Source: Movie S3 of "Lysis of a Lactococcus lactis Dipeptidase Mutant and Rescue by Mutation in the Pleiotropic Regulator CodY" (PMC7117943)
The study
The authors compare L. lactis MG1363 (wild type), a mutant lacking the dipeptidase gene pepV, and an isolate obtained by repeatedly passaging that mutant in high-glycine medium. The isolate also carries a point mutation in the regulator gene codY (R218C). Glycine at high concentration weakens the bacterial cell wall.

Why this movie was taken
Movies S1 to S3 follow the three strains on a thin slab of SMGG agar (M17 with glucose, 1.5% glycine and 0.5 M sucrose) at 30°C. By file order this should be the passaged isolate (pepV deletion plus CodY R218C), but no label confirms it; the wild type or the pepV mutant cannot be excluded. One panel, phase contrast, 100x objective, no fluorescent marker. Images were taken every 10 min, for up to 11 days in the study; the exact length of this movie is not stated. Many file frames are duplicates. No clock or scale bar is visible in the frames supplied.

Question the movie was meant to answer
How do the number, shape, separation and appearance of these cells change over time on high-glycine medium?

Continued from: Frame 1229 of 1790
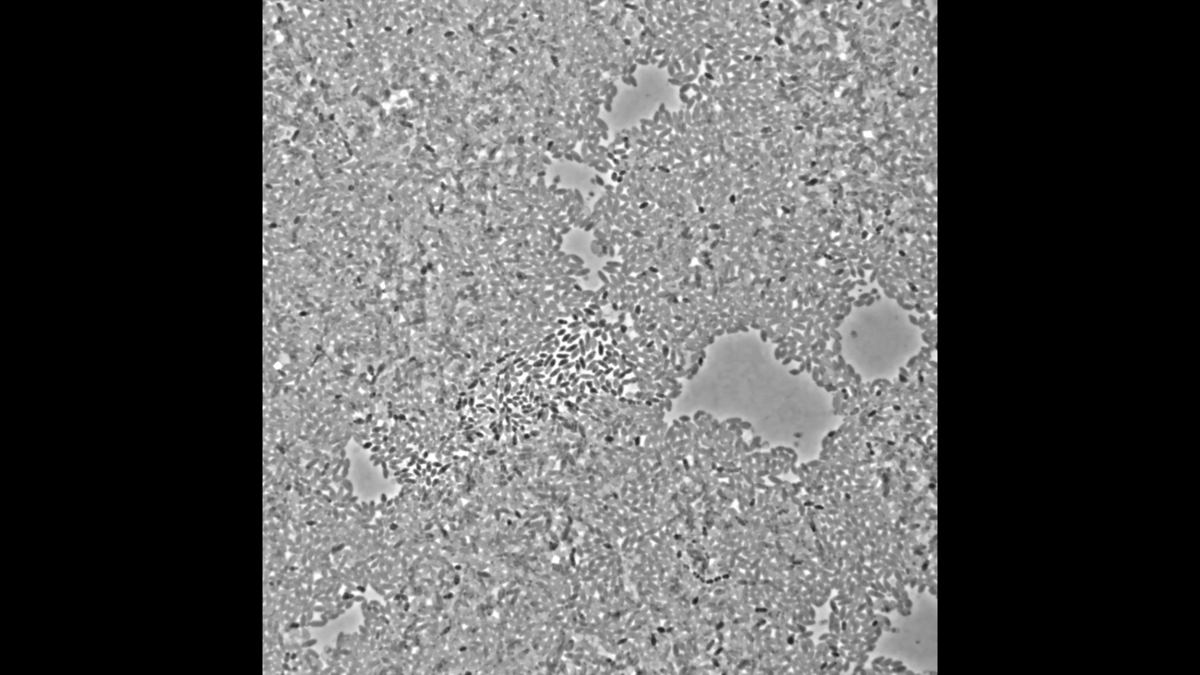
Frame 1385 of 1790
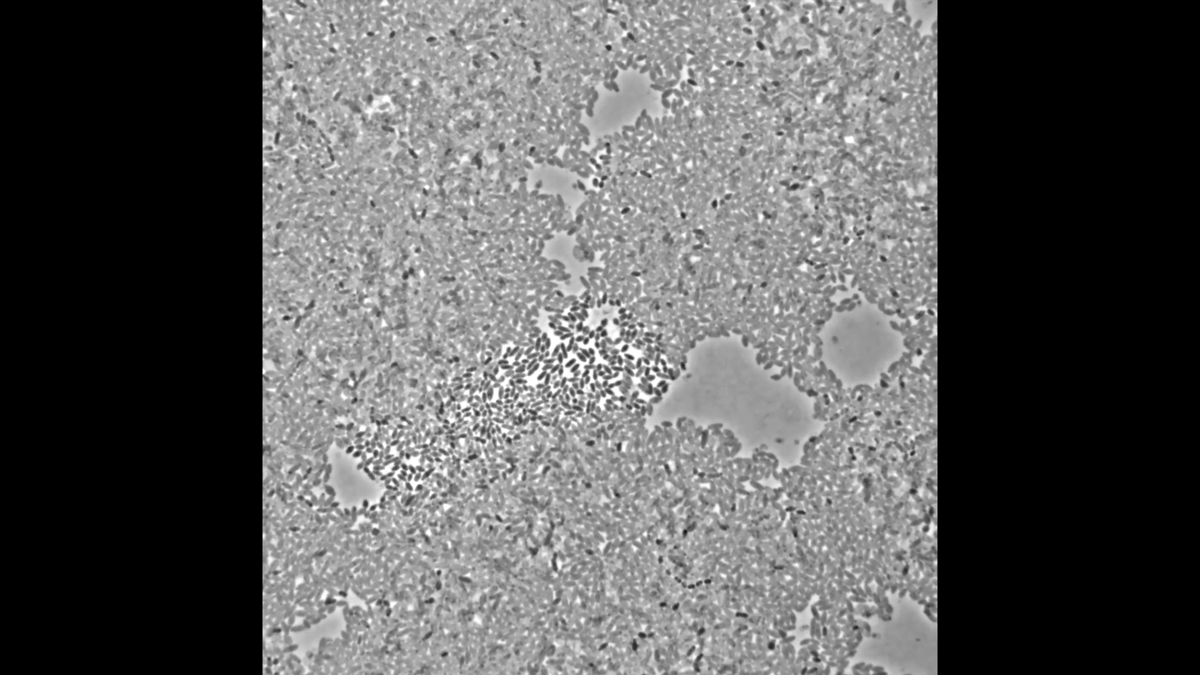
The dark state keeps spreading from cell to cell and now joins the two foci into one band, while the surrounding stationary sheet barely changes. Cells between the foci convert gradually, linking them by mid-interval. Later the band reaches the large opening, and bright spaces widen at its upper end. Its long lower flank moves much less, so the spread follows a path between openings rather than radiating evenly.

Converted cells stay in place as distinct ovoids with wider spaces between them, consistent with shrinkage through water loss. Those spaces are brighter than bare agar, more than shrinkage alone readily explains, although phase halo contributes. Probably the agar is drying or lifting from the glass, letting a fluid or gas film creep between cells. I earlier put too much weight on failing energy supply or membranes; local dehydration fits this route better, though a death-associated signal remains possible.

No ballooning or mass lysis appears, so the walls still hold, but viability cannot be judged.

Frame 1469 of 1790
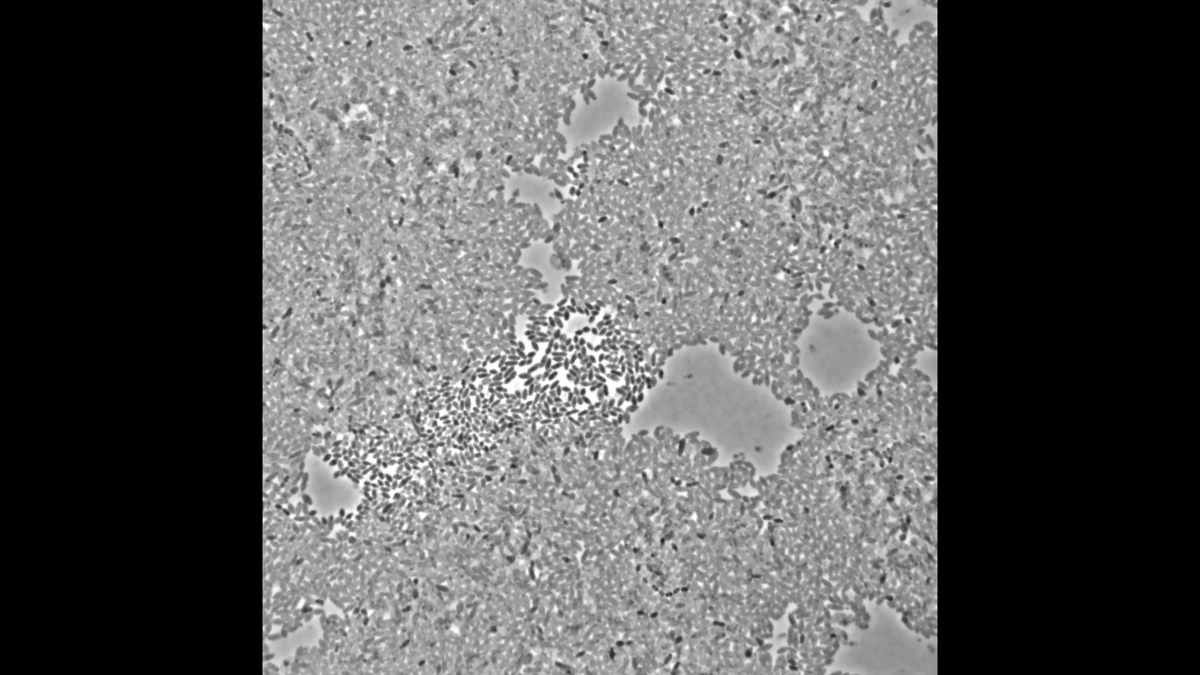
The dark state recruits new cells more slowly, and much of the change has shifted to the inside of the band. The converted area grows by only about a tenth as cells darken along the flanks, mainly in the middle and lower-left stretches, while the surrounding sheet and most openings hold. At the end nearest the central openings, bright spaces between converted cells widen and join into irregular channels, mostly in the first half of the interval, and then largely persist. Cells beside them gather into short files and small clusters, so I overstated that converted cells simply stay in place.

Shrinkage alone would separate cells more evenly; this regrouping suggests that cells have lost contact pressure and are being pulled together, perhaps by capillary forces in a thinning fluid film. That fits local drying or agar lift-off, though missing cells could also enlarge some spaces, and I cannot follow one through lysis within the band. The converted cells remain compact ovoids without ballooning, so their walls still hold shape, but this does not show that they are alive.

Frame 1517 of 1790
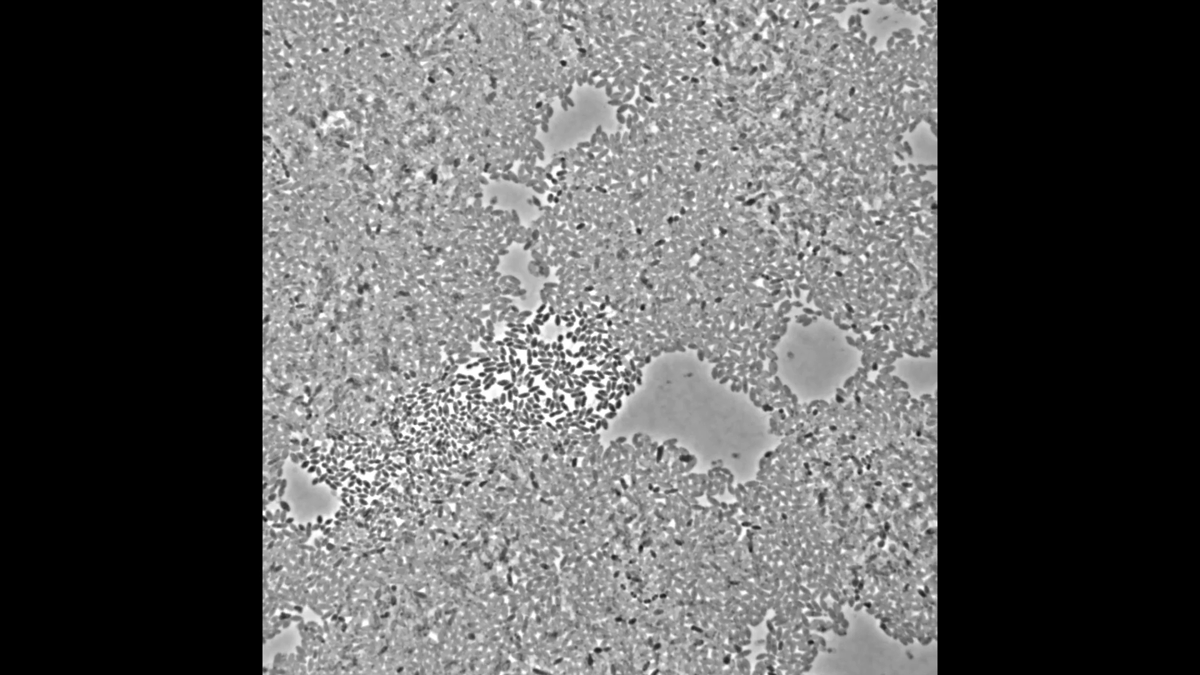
The dark band recruits few new cells, and its main activity is rearrangement inside the end nearest the central openings. Cells there shift relative to one another from frame to frame early on: the long bright channel through them breaks up, its cells spread into a more even arrangement, and smaller spaces reopen, notably along the upper flank. A few more cells darken at the band's upper edge, while the pale sheet and the large openings keep their outlines.

*Lactococcus lactis* does not swim, so fluid flow, capillary pull or small movements of the agar probably shift these cells. Their mobility shows that they are only loosely held, and the partial loss of the channels weakens my earlier picture of steady thinning; a fluctuating fluid film fits better. Some cells at this end look plumper than those farther down the band, which could mean slight rehydration, residual growth or a change of tilt or focus. I see no clear division, ballooning or lysis, so the walls still hold shape, but viability remains unknown.

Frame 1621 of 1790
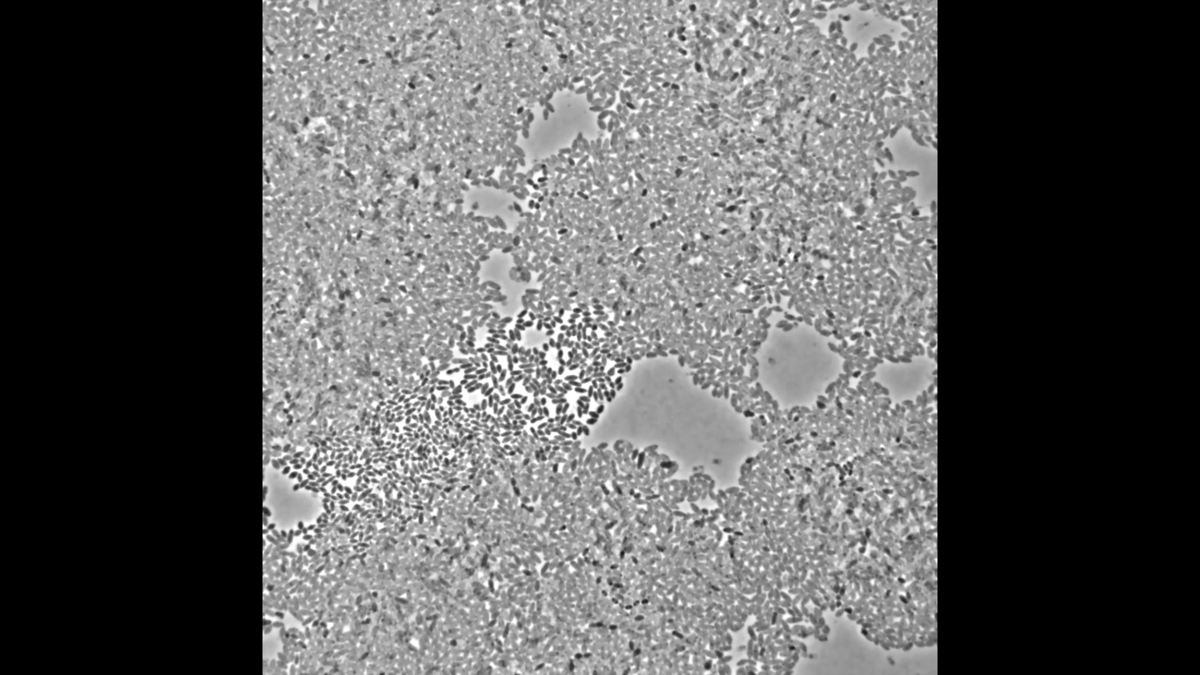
The dark band is still advancing, but now mainly at one place. Along its upper edge, between the lowest central opening and the tip of the large opening, pale, tightly packed cells darken one after another, narrow and draw apart, so the band pushes out by several cell widths. Overall the converted area grows by roughly a tenth; elsewhere the flanks change less, and the pale sheet holds its arrangement and only drifts across the field. Conversion at a moving edge, beside cells already converted, again favours local spread over a field-wide trigger.

Inside the loose end, the older converted cells now shift only slightly and keep the same main spaces, so the forces that moved them earlier have weakened. They remain plumper than those farther down the band, which could mean modest water uptake or a difference of tilt or focus. I see no clear division, so regrowth is not established.

Where the spaces are widest, their centres are as grey as bare agar and only the margins stay bright. Much of the brightness I attributed to a fluid or gas film is therefore probably phase halo around dense cells, so local drying is less certain. The cells keep compact ovoid shapes without ballooning or visible lysis: their walls persist, whether or not they are alive.

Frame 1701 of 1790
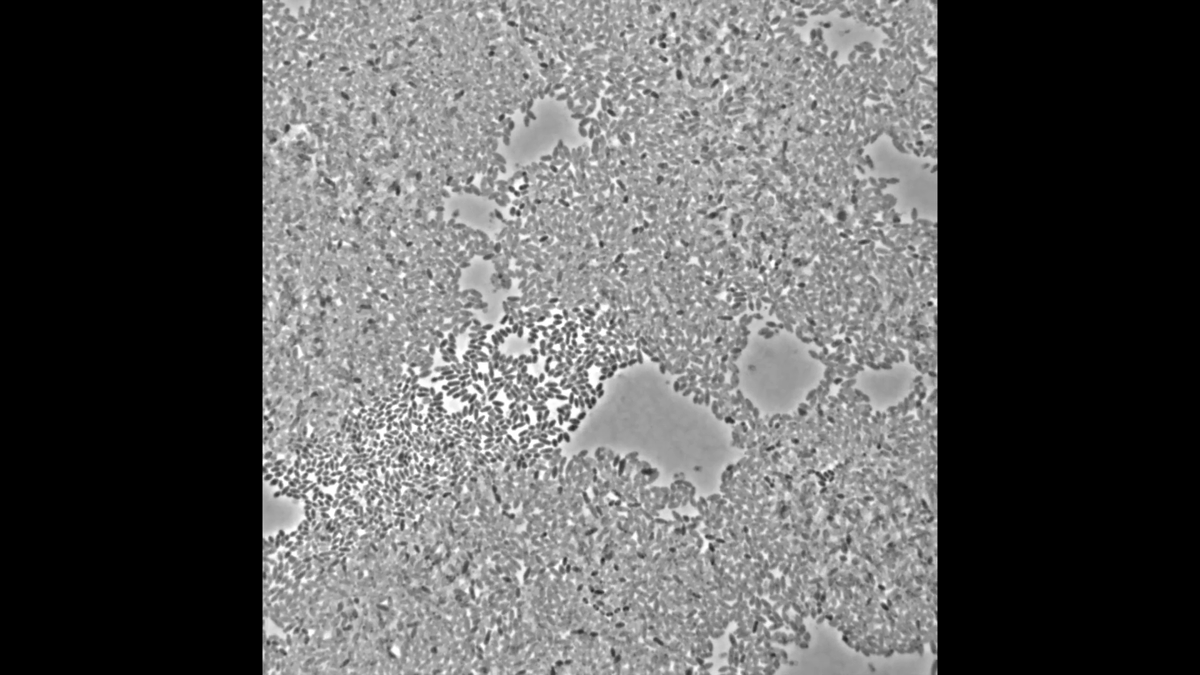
The dark band keeps advancing from the end nearest the central openings, while the stationary sheet around it only drifts. Its upper edge moves on toward the large opening: more pale, packed cells there become small, dense ovoids separated by bright spaces, and dark cells begin to line the near margin of that opening. The converted area grows by about another tenth. Front-like recruitment of neighbours therefore continues, still along a route that joins openings, which fits local water loss or altered fluid but does not exclude a stress signal passed between cells.

Converted cells look paler in the closing frames, but those at the loose end, those farther down the band and unrelated dark cells beside a nearby opening all fade together, so this is a focus change and not evidence of rehydration or leakage. The older converted cells largely keep their neighbours, with only modest widening of a space at the upper flank. They stay compact ovoids without clear division, ballooning or lysis, so neither regrowth nor wall failure is established.

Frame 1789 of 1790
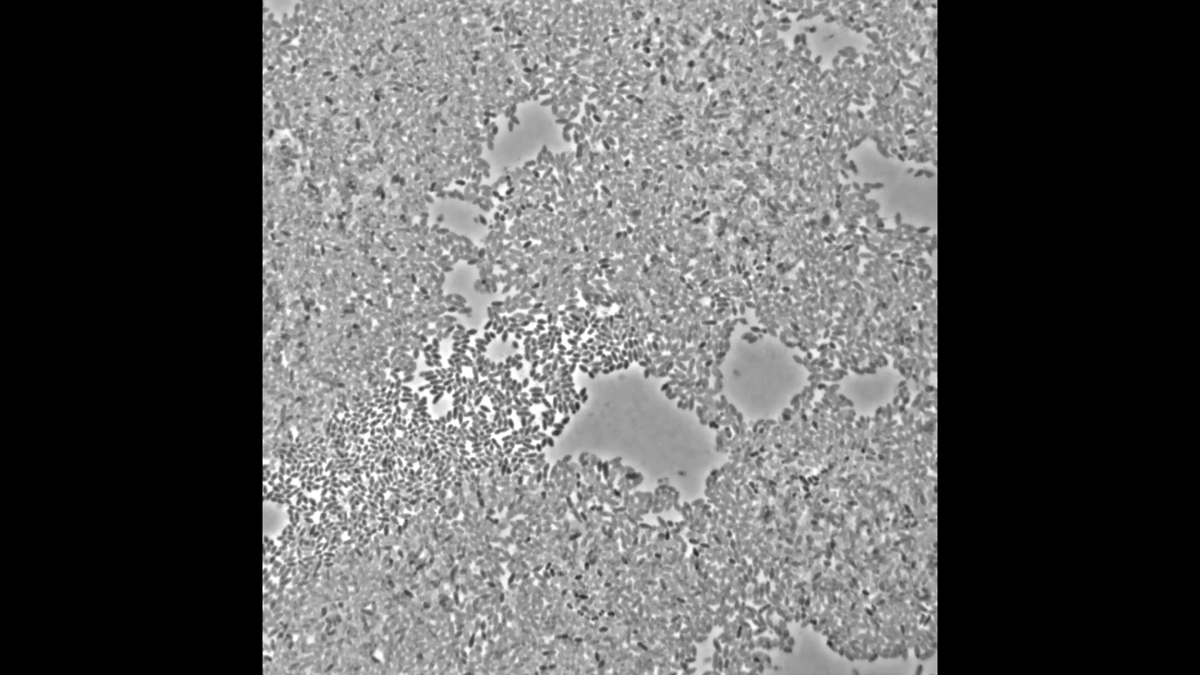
The dark state keeps spreading. Next to the upper tip of the large opening, cells that were pale and tightly packed darken and separate, becoming small, dense ovoids with bright gaps. Conversion continues there through the interval, extends along that opening's margin, and leaves a new bright space at the upper edge. Advance along the edges of openings still fits local water loss or altered fluid, though a stress signal between neighbours remains possible.

Older converted cells mostly keep their places. Many look paler at the close, but the very dark cells beside the small opening fade too, so this last change is probably focus and adds little support for rehydration.

The surrounding sheet remains stationary. Across the movie, these bacteria grew in chains, separated, then stopped with bare agar remaining; a minority became small and dark. A few single cells lost their contents or became pale, rounded bodies, but I see no widespread ballooning or mass lysis, so most walls held despite glycine. Phase contrast cannot show which cells remain alive.

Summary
*Lactococcus lactis* must expand its peptidoglycan, build septa and cut them while glycine can enter peptidoglycan precursors and weaken cross-linking; sucrose eases the osmotic load. File frames give the order here, because duplicates and the missing clock prevent conversion to hours.

By frame 145, most founders had lost phase density, grown and divided, forming bent chains that merged into a nearly confluent layer; a minority stayed dark, and at least one of these faded to a remnant without dividing. By 285, growth had slowed and most chains had resolved into tapered single cells, so separation was delayed rather than blocked. Small openings kept closing until about 545; by 769 the population was nearly stationary despite bare agar, which suggests nutrient or acid limitation.

From about 870 to 941, a patch of cells turned small and dark, and a second focus formed beside the central opening by 1005. The state spread fastest through 1229 and 1385, joining the foci into a band, then more slowly but without a lasting stop to 1789, mainly along the upper edge toward the large opening. Water loss, altered fluid around the cells, or death could explain it. I saw isolated lysis and rounded pale bodies, but no widespread ballooning or mass lysis.

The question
The movie answers this partly. Number rises strongly between frames 1 and 145, then more slowly, with little net change after about 545; I made no cell counts. Cells change from compact ovoids to paler ovoids and short rods (145), then mostly to tapered cells (285 onward). Separation lags at 145 and catches up by 285. Appearance stays largely stable until about 870, when a minority starts to become small, dark and more widely spaced (to 1789). Most cells therefore grow and keep intact outlines on high glycine. The study's other two movies differ sharply: in one, growing cells swell into irregular, rounded forms; in the other, most founders fade without forming colonies and a few balloon into large spheres. The scarcity of swelling here is thus a real difference between movies. It fits the isolate expected from file order, but the movie cannot itself establish the strain, an effect of PepV or CodY, doubling time, viability, or how often single cells lyse within the crowded sheet.

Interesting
1. The dark state spreads between neighbours, partly along openings (941 to 1789). It could reflect local dehydration, a changing fluid film, or a death-associated signal. I am confident of the spread, not the cause. A membrane-integrity dye, a fluorescent tracer in the medium and controlled humidity would separate these.

2. Chains form during fast growth and resolve as it slows (145 to 285). Septal cleavage may lag behind septation, then catch up. I am fairly sure of the sequence and moderately sure of the explanation. A wall-labelling pulse, with an *acmA* mutant and AcmA activity measurements, would test it.

3. Growth stops while bare agar remains (769 onward). Nutrients, acid or drying may limit the cells more than space does. I am confident that openings persist, but only moderately confident that they reflect such a limit; their surface might also resist spreading. A pH reporter and perfusion with fresh medium at the same glycine and sucrose would show whether growth restarts.

